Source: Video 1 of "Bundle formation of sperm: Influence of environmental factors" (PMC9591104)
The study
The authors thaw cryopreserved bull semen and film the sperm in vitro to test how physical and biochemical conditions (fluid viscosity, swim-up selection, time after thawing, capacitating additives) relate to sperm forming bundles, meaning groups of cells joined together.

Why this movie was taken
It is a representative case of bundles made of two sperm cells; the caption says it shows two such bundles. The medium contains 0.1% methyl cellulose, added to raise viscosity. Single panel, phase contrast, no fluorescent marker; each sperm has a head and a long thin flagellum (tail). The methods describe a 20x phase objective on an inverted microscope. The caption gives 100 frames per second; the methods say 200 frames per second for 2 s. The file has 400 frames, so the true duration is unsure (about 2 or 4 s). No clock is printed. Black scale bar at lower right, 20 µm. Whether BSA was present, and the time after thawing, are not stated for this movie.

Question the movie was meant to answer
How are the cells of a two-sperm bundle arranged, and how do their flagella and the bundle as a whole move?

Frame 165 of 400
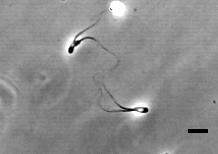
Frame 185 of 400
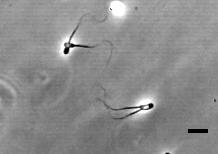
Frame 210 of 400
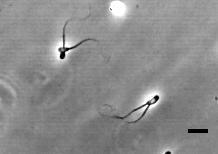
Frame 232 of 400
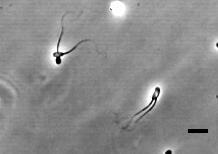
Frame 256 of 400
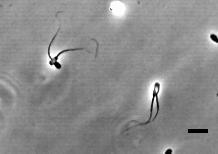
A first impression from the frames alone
The staggered pair changes from a near-tandem to a crossed, scissor-like arrangement without coming apart. Seen: at 45-120 the rear cell's thick base lies behind the leading head and often nearly in line with it. By 172-185 it stands well off that axis, and from about 194 two head bodies cross near the leading cell's neck. They stay splayed to 400. The angle swings with each beat, but its mean does not return to the early value, so the bundle is remodelled as well as flexed. The change comes at about the time the neighbouring pair's tails clear this pair's tails (about 165-185). Inference: the adhesive contact may be a small pivot, or may creep under repeated torque, or the neighbour's tails may have restrained the rear cell until they parted. Rotation of the joint plane into the image plane is a serious alternative. The background says only that cells are joined and describes no arrangement changing during swimming.

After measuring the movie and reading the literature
One joined sperm pair slips into a cross
In one of three filmed two-sperm pairs, the two heads flex against each other while swimming, and one head appears to shift about 3 µm across the other, so the pair goes from nearly end-to-end to crossed without separating.

One pair of bull sperm, of three two-cell pairs followed, changes how its heads are joined while it swims. The deciding test, 3D imaging, cannot be run here, and no other movie gives a clear repeat.

At the start the two cells lie nearly end to end, the rear cell's front overlapping the back of the leading head. By the end they form a crossed V, two head fronts side by side and tails crossing behind. The reader saw this correctly, but the timing needs changing.

A two-head model was fitted to every frame, and overlays follow the heads. The mean angle rises from 24 degrees in the first 40 frames to about 77 at 201-280, then falls to 46. Opening starts at once and half recovers. On top of this come fast swings of tens of degrees, with a dominant period that varies between stretches.

The lasting change is where the heads touch. Mostly at frames 165-200, the overlap on the rear head moves from near its front to near its middle and stays there. At the same angle (60-80 degrees) the rear tip passes the leading midline by 1.5 px before frame 165 (n=30), 4.3 px at 200-300 (n=46) and 5.1 px at 301-400 (n=30); the rear base shifts the same way by about 3 px, or 3 µm. Raw grey level shows the tip emerging. One fixed pivot fits the whole movie poorly, 1.7 px against 0.3-0.7 in most windows.

Several measurements weaken this. The leading head widens from 4.1 to 5.0 px and the fit residual doubles. Its fitted length is unstable. The neighbour pair keeps its angle, but its fitted separation also drifts by about 1 px. Along the leading axis the rear centre moves under 2 px. Roll remains the main rival; the rear head's steady length and width and small stacking parallax (inference) argue against roll alone.

The neighbour's tails part as the slip occurs, but the opening precedes that; a trigger role is one coincidence.

The source paper reports head adhesion, synchrony, counts and speeds, not a moving joint (Figs 2, 4, 5 by caption only). The nearest opened work, a rodent model with breakable head links, makes slip unsurprising. I found no measurement in print, though older bull-pair work was out of reach. Seen: swing, trend and lasting shift in projection. Untested: cause, bond mechanism, generality.

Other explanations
(a) Roll or tilt of a rigid pair (about 15% as main cause). FOR: the leading head widens 4.1 to 5.0 px and darkens, so tilt up to about 35 degrees, or a focus change, is likely. AGAINST: freed rear-head length stays 9.6-10.6 px and width 4.2-5.1 px, so it is never strongly foreshortened; showing a constant 77 degrees as 24 would need it nearly end-on. Parallax of heads stacked about 1 µm apart (assumed) is too small for 3 µm. Not excluded in 3D.
(b) Fixed-pivot flexing with no slip (about 10%). AGAINST: at the same angle the tip protrudes three times further later; one pivot fits poorly.
(c) Model, focus or contrast artefact for the slip (about 10%). FOR: separation drift in the control pair, rising residual, unstable leading-head length. AGAINST: the shift is three times that drift and shows in aligned averages and raw grey level.
(d) Release from the neighbour's tails, as a trigger compatible with the best reading (about 20%). FOR: tails last lie close at about 156-170 and part by about 172-185, as the slip occurs. AGAINST as cause of opening: the angle rises from frame 1 with tails interleaved. One coincidence; exact contact could not be timed.

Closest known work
Nearest opened: PMC4123693 (passages): Peromyscus model in which heads are joined by breakable adhesive springs, so relative turning and rebinding are allowed in principle; it analyses group size and velocity. Left as new: a measured contact shift within one real bull pair.
PMC9591104 (source, read): same movie; head adhesion, synchrony, counts, speeds; no change of joint.
PMC7463926 (passages): bovine head-to-head agglutination, mostly two-cell, suppressed by heparin, BSP proteins proposed; no joint mechanics in the passages seen.
PMC13031697 (passages): bovine bundles by dynamic mode decomposition; attributes head brightness change to rotation, which supports rival (a); cites Zhang et al. on single-to-paired swimming, not reached by search.
PMC4354980 (abstract opening only): mouse sperm transient attachments and rolling.
Lead from memory, untested: Woolley and colleagues on conjoined bull sperm pairs; not found.

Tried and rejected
Centre separation as slip measure (5.8 to 3.8 px) was downgraded: freeing head length makes the leading centre unstable, and the control pair drifts about 1 px too. Tail angle alone was rejected: the rear tail swings out to about frame 200, then comes back, hiding the lasting change. The first blob tracker jumped to the overlap patch; hand-placed points plus the model replaced it. Neighbour release as cause of the opening was rejected because opening starts too early. Not run: multi-plane test (no data), matched-angle test on the control pair, frame-by-frame tracking of pairs in Videos 2-4.

